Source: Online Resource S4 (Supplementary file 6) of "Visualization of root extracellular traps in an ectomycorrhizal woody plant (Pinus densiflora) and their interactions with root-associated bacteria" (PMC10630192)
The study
The authors germinate Japanese red pine seeds aseptically and use microscopy to examine the cells shed from the primary root cap (root-associated, cap-derived cells) and the material around them, and how these interact with bacteria isolated from pine roots.

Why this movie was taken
It appears to belong to a group of movies (S3-S5) used to examine the condition of cap-derived cells after separation from the root. Separated cells were kept in sterile water at 25 °C and examined soon after isolation and at set times up to 28 days; the time for this movie is not given. The view is a single panel that looks like transmitted light (bright-field), with no evident fluorescent marker; any stain is unstated. One elongated cell fills most of the field. No bacterial treatment is indicated. Frame interval, playback speed and scale are not given; black side bars are not part of the image.

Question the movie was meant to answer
What can be seen inside a cap-derived cell after it has left the root, and does anything there change position over time?

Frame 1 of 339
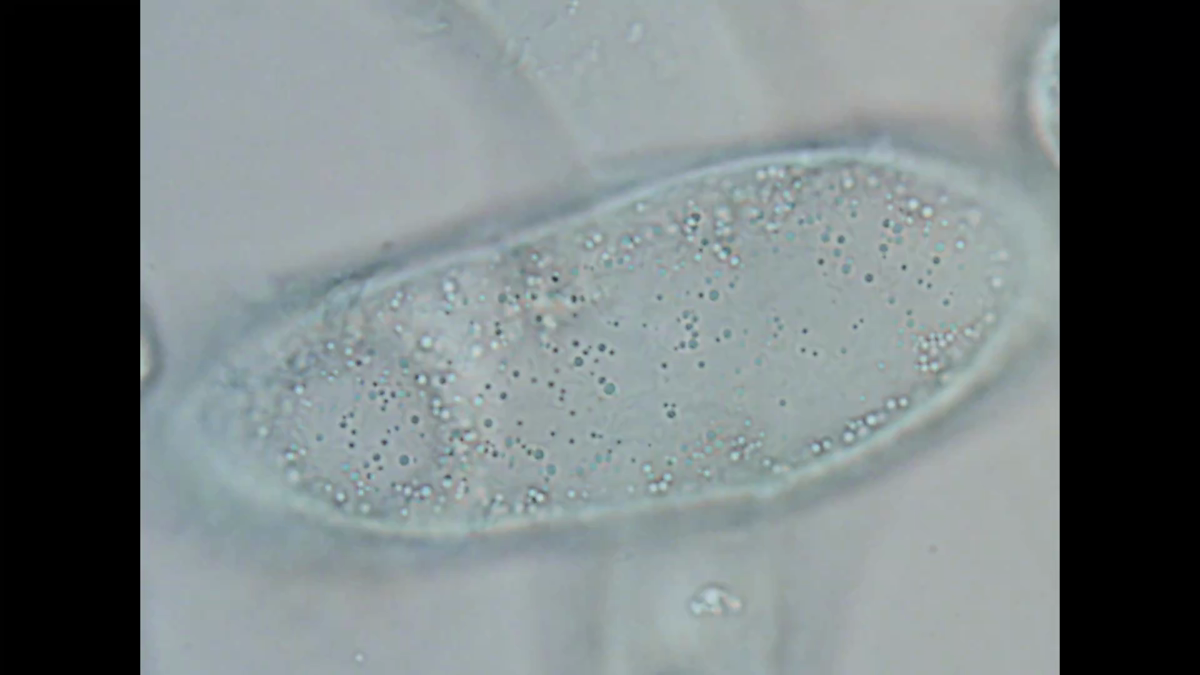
This is a cap-derived cell of red pine, released from the root cap surface and now living, if it is alive, on its own reserves in water. A stiff wall encloses it. In cells of this type a thin layer of cytoplasm usually lies against the wall around a large vacuole, often with strands crossing it, and in living plant cells myosin carries organelles along actin through those layers. That transport needs ATP, so directed movement would suggest that the detached cell still respires and keeps its cytoskeleton; aimless jiggling could be Brownian motion alone.

At this moment the cell looks structurally whole: the wall outline is smooth and continuous, and the contents reach close to it, with no obvious shrinkage. Many small round granules crowd the periphery and a band crossing the cell nearer its narrower end, while the broad middle is sparser. This fits peripheral cytoplasm around a vacuole, with the band probably a cytoplasmic bridge or the region around the nucleus, though no nucleus is clear. The granules are probably lipid droplets, with small plastids or vesicles possible; their bright or dark centres may reflect focal depth rather than different kinds. A neighbouring cell holds only a refractile clump in otherwise clear contents, perhaps a dead one. One frame cannot show motion.

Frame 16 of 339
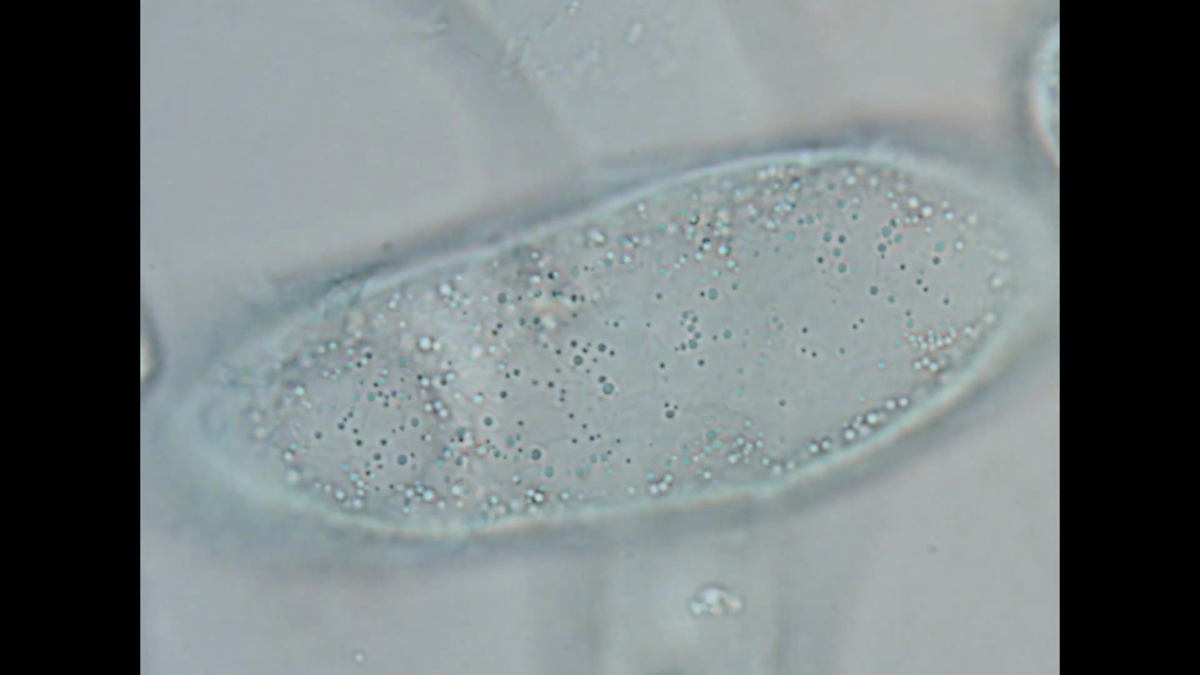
The cell is rearranging some of its granules while most of them hold their places. Over the broad middle, many keep the same neighbours and spacing, as expected if they sit in a thin, viscous or cytoskeleton-bound layer of cytoplasm beneath the wall rather than floating freely in vacuolar sap. Along the upper margin of the narrow end, granules regroup into a more distinct row, and near the broad end a compact cluster loosens while a few granules close by shift by roughly a diameter or more. The wall and neighbouring cells stay put, so drift of the whole cell does not explain these local changes, although slight refocusing may contribute to granules brightening.

The motion is small and has no shared direction, so there is no clear streaming. Slow, patchy actin-myosin transport is possible, but constrained Brownian motion fits too. The granule-edged rounded area in the narrow end may be a vacuole lobe or the nucleus; it holds its shape.

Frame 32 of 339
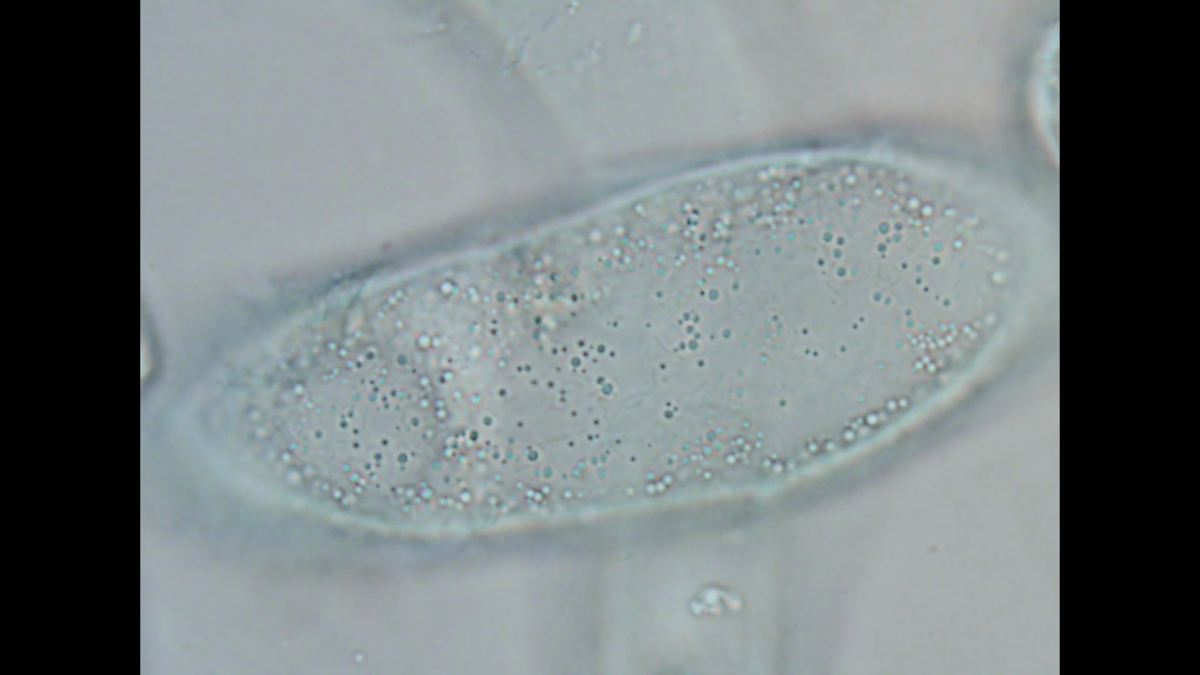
The cell is still shuffling individual granules locally, without moving its cytoplasm as a stream. Across the rounded area in the narrow end, most granules keep their arrangement, but a larger one becomes distinct near the upper rim partway through the interval and stays there. It could have moved along the surrounding cytoplasm or risen into the focal plane. At the lower end of the crossing band the granules regroup, and near the broad end two granules draw closer while many others barely move.

This unevenness suggests that mobility depends on where a granule sits, with the thicker cytoplasm of the band and margins probably allowing more exchange than the thin layer under the wall. No granule makes a clear long, straight run, so weak actin-myosin transport and confined Brownian motion both remain possible. The wall and the rounded area hold their shape, giving no sign of shrinkage or collapse.

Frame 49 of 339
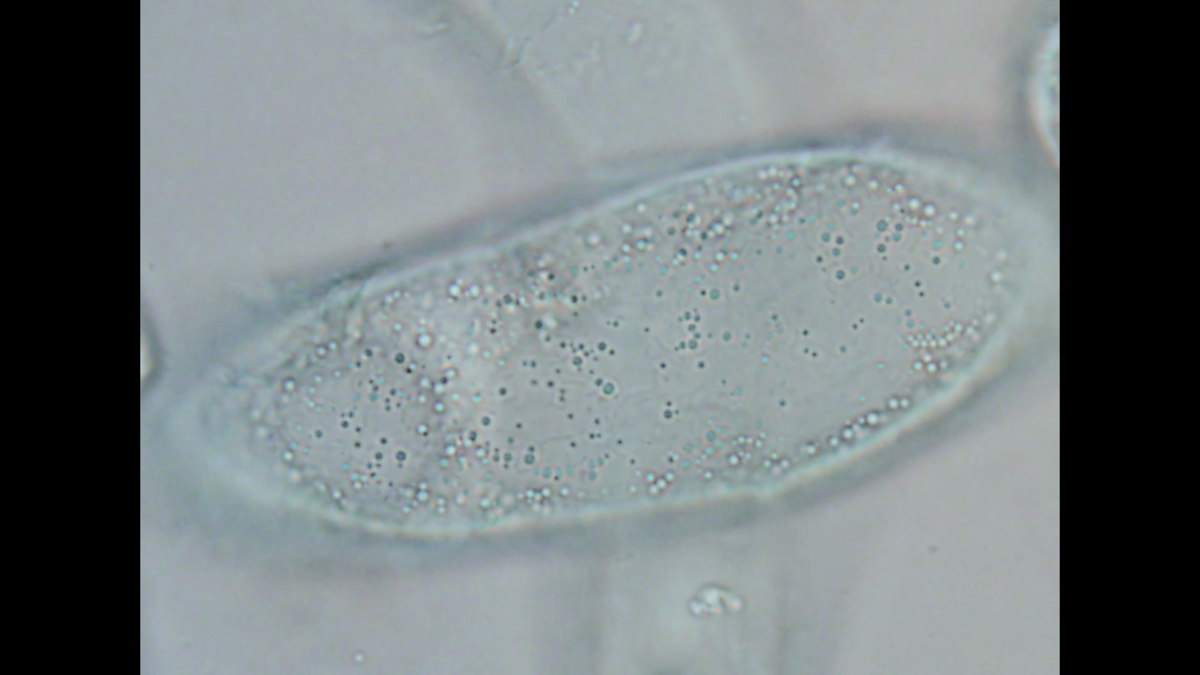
The cell lets one granule on the face of its rounded area slide toward the crossing band and change depth. Dark-centred at first, the granule shifts a little toward that rim, pales almost to nothing, and is bright-centred there by the end, while small granules beside it stay sharp. That order suggests it passed through the focal plane as it followed the curve between the compartment and the wall, so dark and bright centres probably report depth, not two kinds of granule.

In the upper part of the band, granules line up in a short row that then loosens, beside the upper margin several regroup into a tighter cluster, and at the band's lower end a dense knot opens out. Pairs and triplets in the broad middle keep their spacing, so a drifting cell cannot explain this. Thermal motion in a looser matrix and slow actin-myosin transport both still fit.

The rounded area now looks more like a vacuole lobe than the nucleus, because sharp granules lie across its face, probably in cytoplasm pressed between it and the wall. The nucleus may sit in the paler, hazy part of the band, but no envelope or nucleolus is visible.

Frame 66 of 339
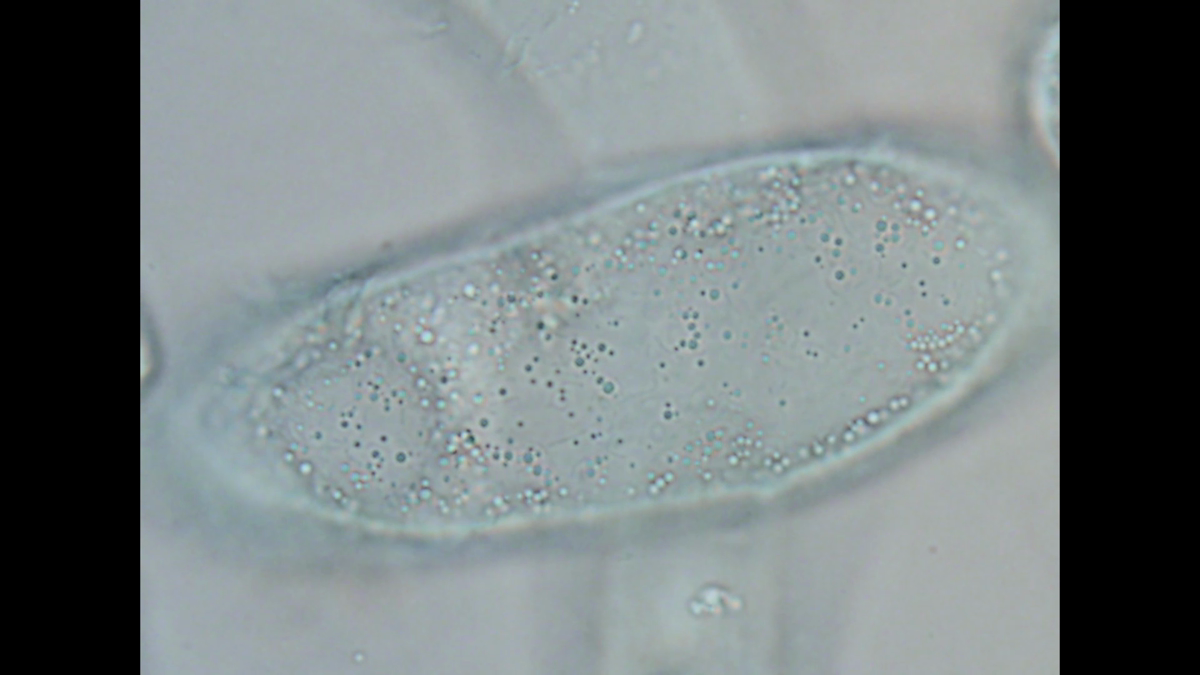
The cell carries a small granule across the face of its rounded compartment while the neighbours hold still. The granule starts just below the larger dark granule there, slides past it and travels about four of its own diameters toward a second, medium-sized granule nearer the narrow tip, without turning back. A steady passage between stationary neighbours is more than confined jiggling would usually give. Brief pulling along a cytoskeletal strand is a good candidate, but one run cannot exclude free diffusion in a less crowded path.

The larger granule at the upper rim pales late in this interval without leaving its place. Small granules beside it stay sharp, so it probably moved slightly in depth. On the rim facing the narrow tip, one granule fades while another, lower down, becomes prominent.

At the band's lower end, scattered granules gather into a tight knot where an earlier one had opened out. Such reversible clustering fits mobile cytoplasm between vacuole lobes better than permanent aggregation or droplet fusion. Pairs and triplets over the broad middle still keep their spacing.

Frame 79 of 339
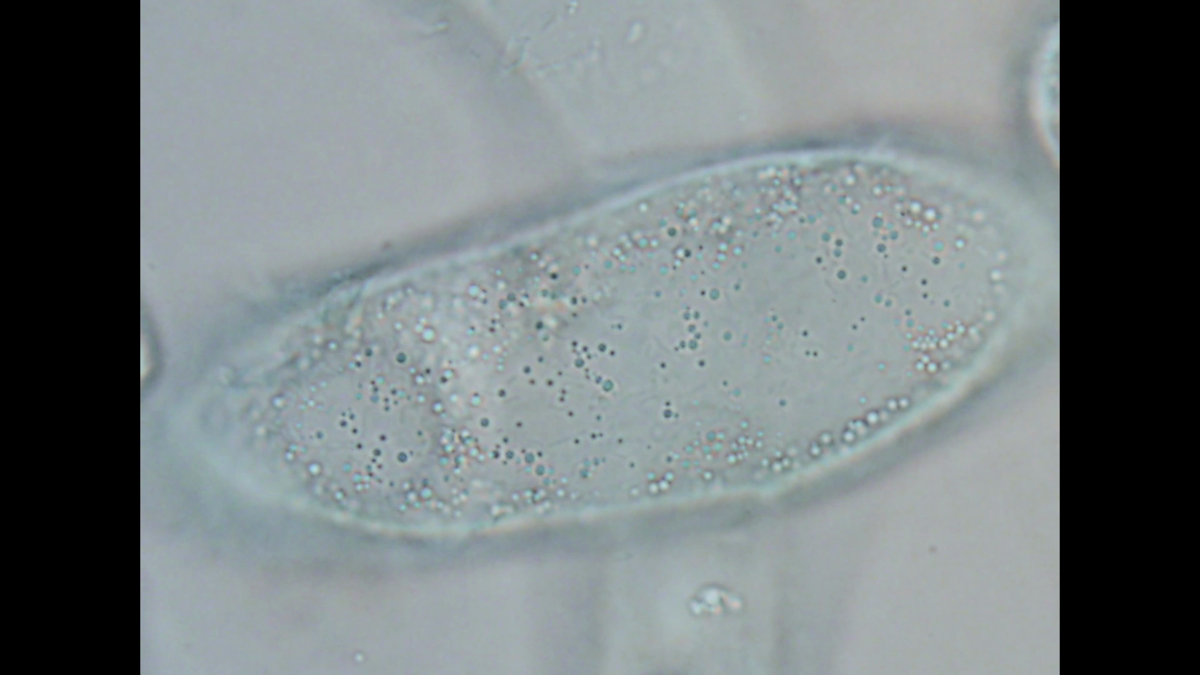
The cell finishes bringing the small travelling granule on its rounded compartment's face up to the medium-sized one, where it slows beside a chain of others. It has covered several of its own diameters since leaving the larger dark granule, which has not moved. Movement that starts, holds its direction and slows at a new neighbour resembles the stop-and-go travel of organelles on actin in other plant cells, though chance diffusion is not excluded.

The larger granule that had paled at the upper rim darkens again in the same place, so it probably made a short, reversible excursion in depth. Neighbouring small granules keep their arrangement, so a focus shift of the whole cell is a poor explanation.

The knot at the lower end of the crossing band persists but rearranges internally, and along the upper margin a tight cluster loosens, again suggesting contact without permanent fusion. Pairs and triplets over the broad middle hold their spacing, apart from slight jostling. Two sorts of motion may therefore coexist, local jiggling in most granules and an occasional longer run; survival is still unproven.

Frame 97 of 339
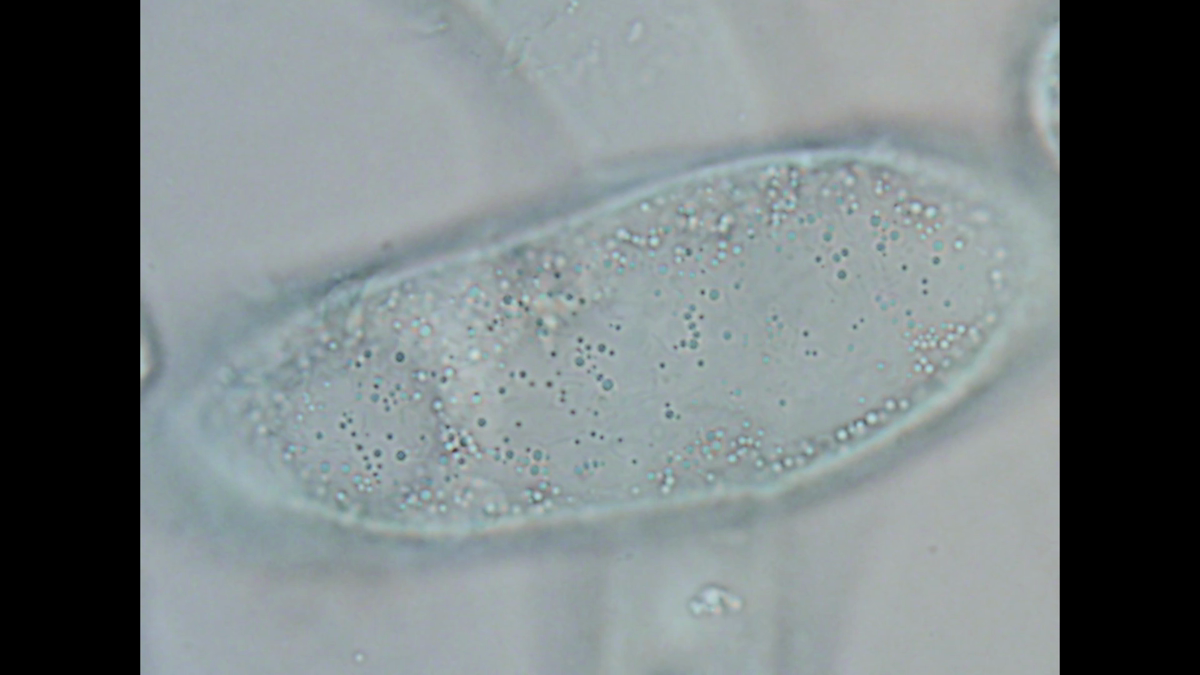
The cell keeps most granules in the thin cytoplasm across the rounded area and broad middle nearly in place, while those in the crossing band and margins trade neighbours. On the compartment's face, the small granule that travelled earlier moves a little farther and then sits in a short oblique chain between the medium granule and a trio of dark ones. Its run has ended, so whatever moved it was intermittent. The larger granule at the upper rim stays put.

At the band's lower end, the compact knot stretches along the compartment's edge, and beside it some granules at the lower margin draw together. Along the upper margin beyond the band, several form a short row partway through and then regroup. This again suggests that granules touch and separate without fusing, probably in fluid cytoplasm squeezed between vacuole lobes.

Several granules in the band and near the narrow tip change contrast late on, probably by moving in depth. Jiggling explains most of what is seen here, but brief active transport remains a good candidate for the run just ended. The wall and contents still show no collapse.

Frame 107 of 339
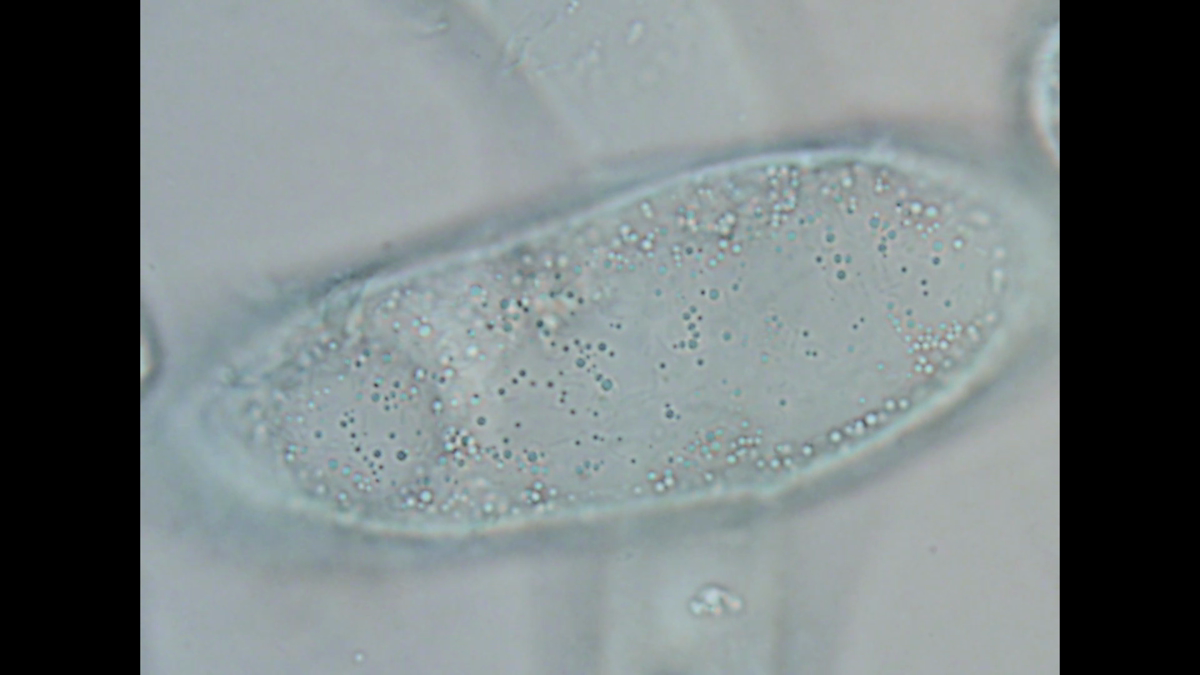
The cell moves the larger granule off its place at the upper rim of the rounded compartment. The granule stays dark early on, then slides along the rim toward the narrow tip by a little more than its own diameter, paling as it goes, and is faint but still traceable at the end. Its steps keep one direction, while the small granules just below it and the dark one lower on the compartment keep their spacing, so this is neither cell drift nor a focus change. Sideways travel with a steady change in depth fits a granule following the curve of cytoplasm around a vacuole lobe. After a long rest at one spot, this looks more like a short pull along the cytoskeleton than jiggling in a pocket, but a single run does not settle that.

At the lower end of the crossing band, the stretched group quickly draws back into a compact knot, so that clustering remains reversible. Granules along the upper margin also bunch more closely, while those over the broad middle barely jostle. Faint thread-like lines there may be thin cytoplasmic strands or ER, but no granule is seen running along them.

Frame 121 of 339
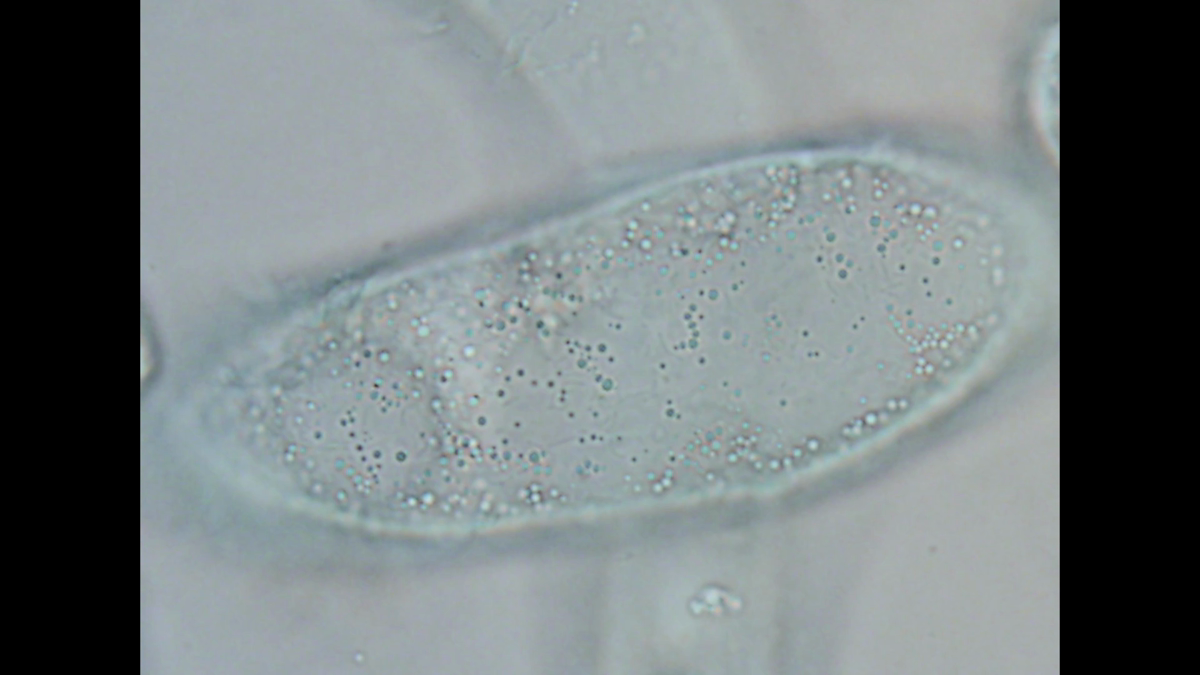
The cell brings the larger granule to rest at a new place on the upper rim of its rounded compartment. The granule moves slightly farther toward the narrow tip, turns from a faint disc to a bright-centred one, and then stays beside a smaller dark granule, about one and a half of its diameters from where it had rested. Its old place stays empty, so it has been displaced, not merely carried out of focus and back. The reversal of contrast suggests that it crossed the focal plane as it rounded the vacuole lobe. Rest, a short run in one direction and rest again resemble the stop-and-go motion of organelles on actin in other plant cells.

The cytoplasm at the lower end of the crossing band lets its knot spread into a looser chain along the lobe's edge, and at the band's upper end a few granules come into view as a short column near the wall. Over the broad middle, pairs and triplets keep their spacing.

The granules do not stick firmly or visibly fuse. Active transport is now a better explanation for the few longer runs, with thermal jiggling enough for the rest.

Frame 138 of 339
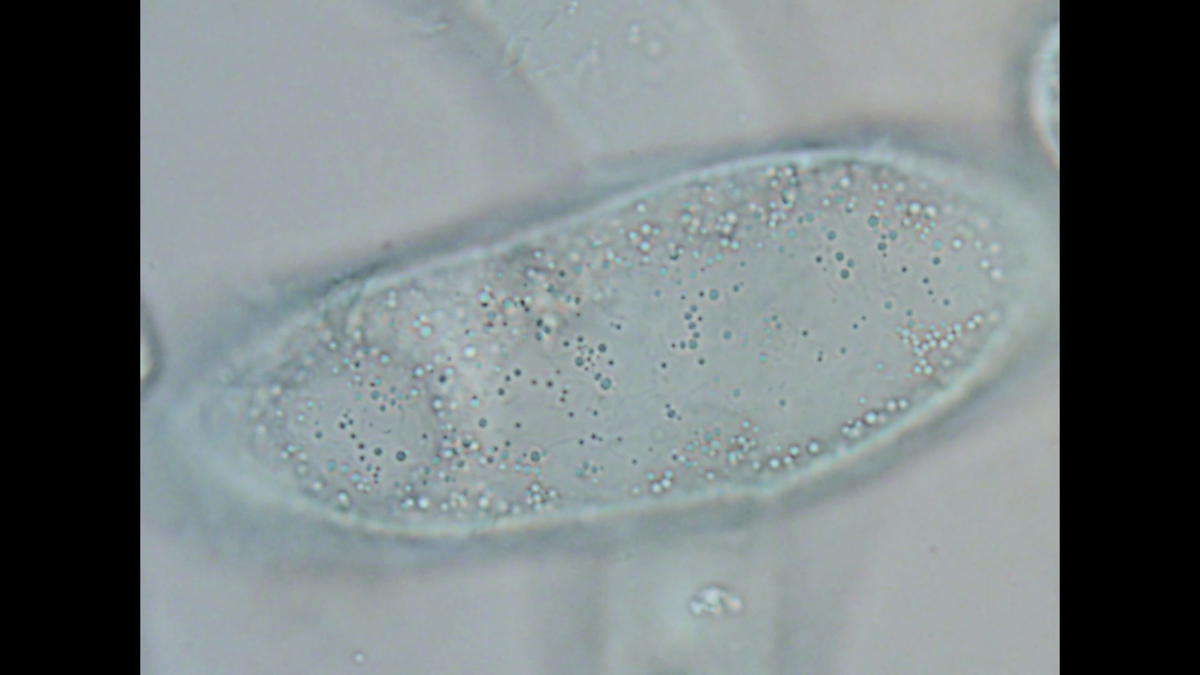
The cell holds the displaced larger granule at its new site on the upper rim of the rounded compartment, where it stays bright-centred beside a smaller dark one that pales late on. It shows no sign of returning, so its run ended in a stable stop. The compartment becomes more clearly ringed by granules from about midway, supporting a vacuole lobe bordered by thicker cytoplasm. Most granules pressed across its face hold their pattern, although a few very small particles there keep tumbling past one another, as expected for thermal motion of the lightest bodies.

In the crossing band, the lower chain packs into a knot and then loosens again, while the short column near the upper wall is no longer distinct. A group where the band meets the broad middle also changes its spacing, although pairs farther away stay fixed. Mobility thus extends slightly into the layer beside the band, perhaps because the cytoplasm is thicker there.

Jiggling suffices for most of these changes. The stopped granule and its still neighbours show that a longer move need not carry the surrounding cytoplasm with it.

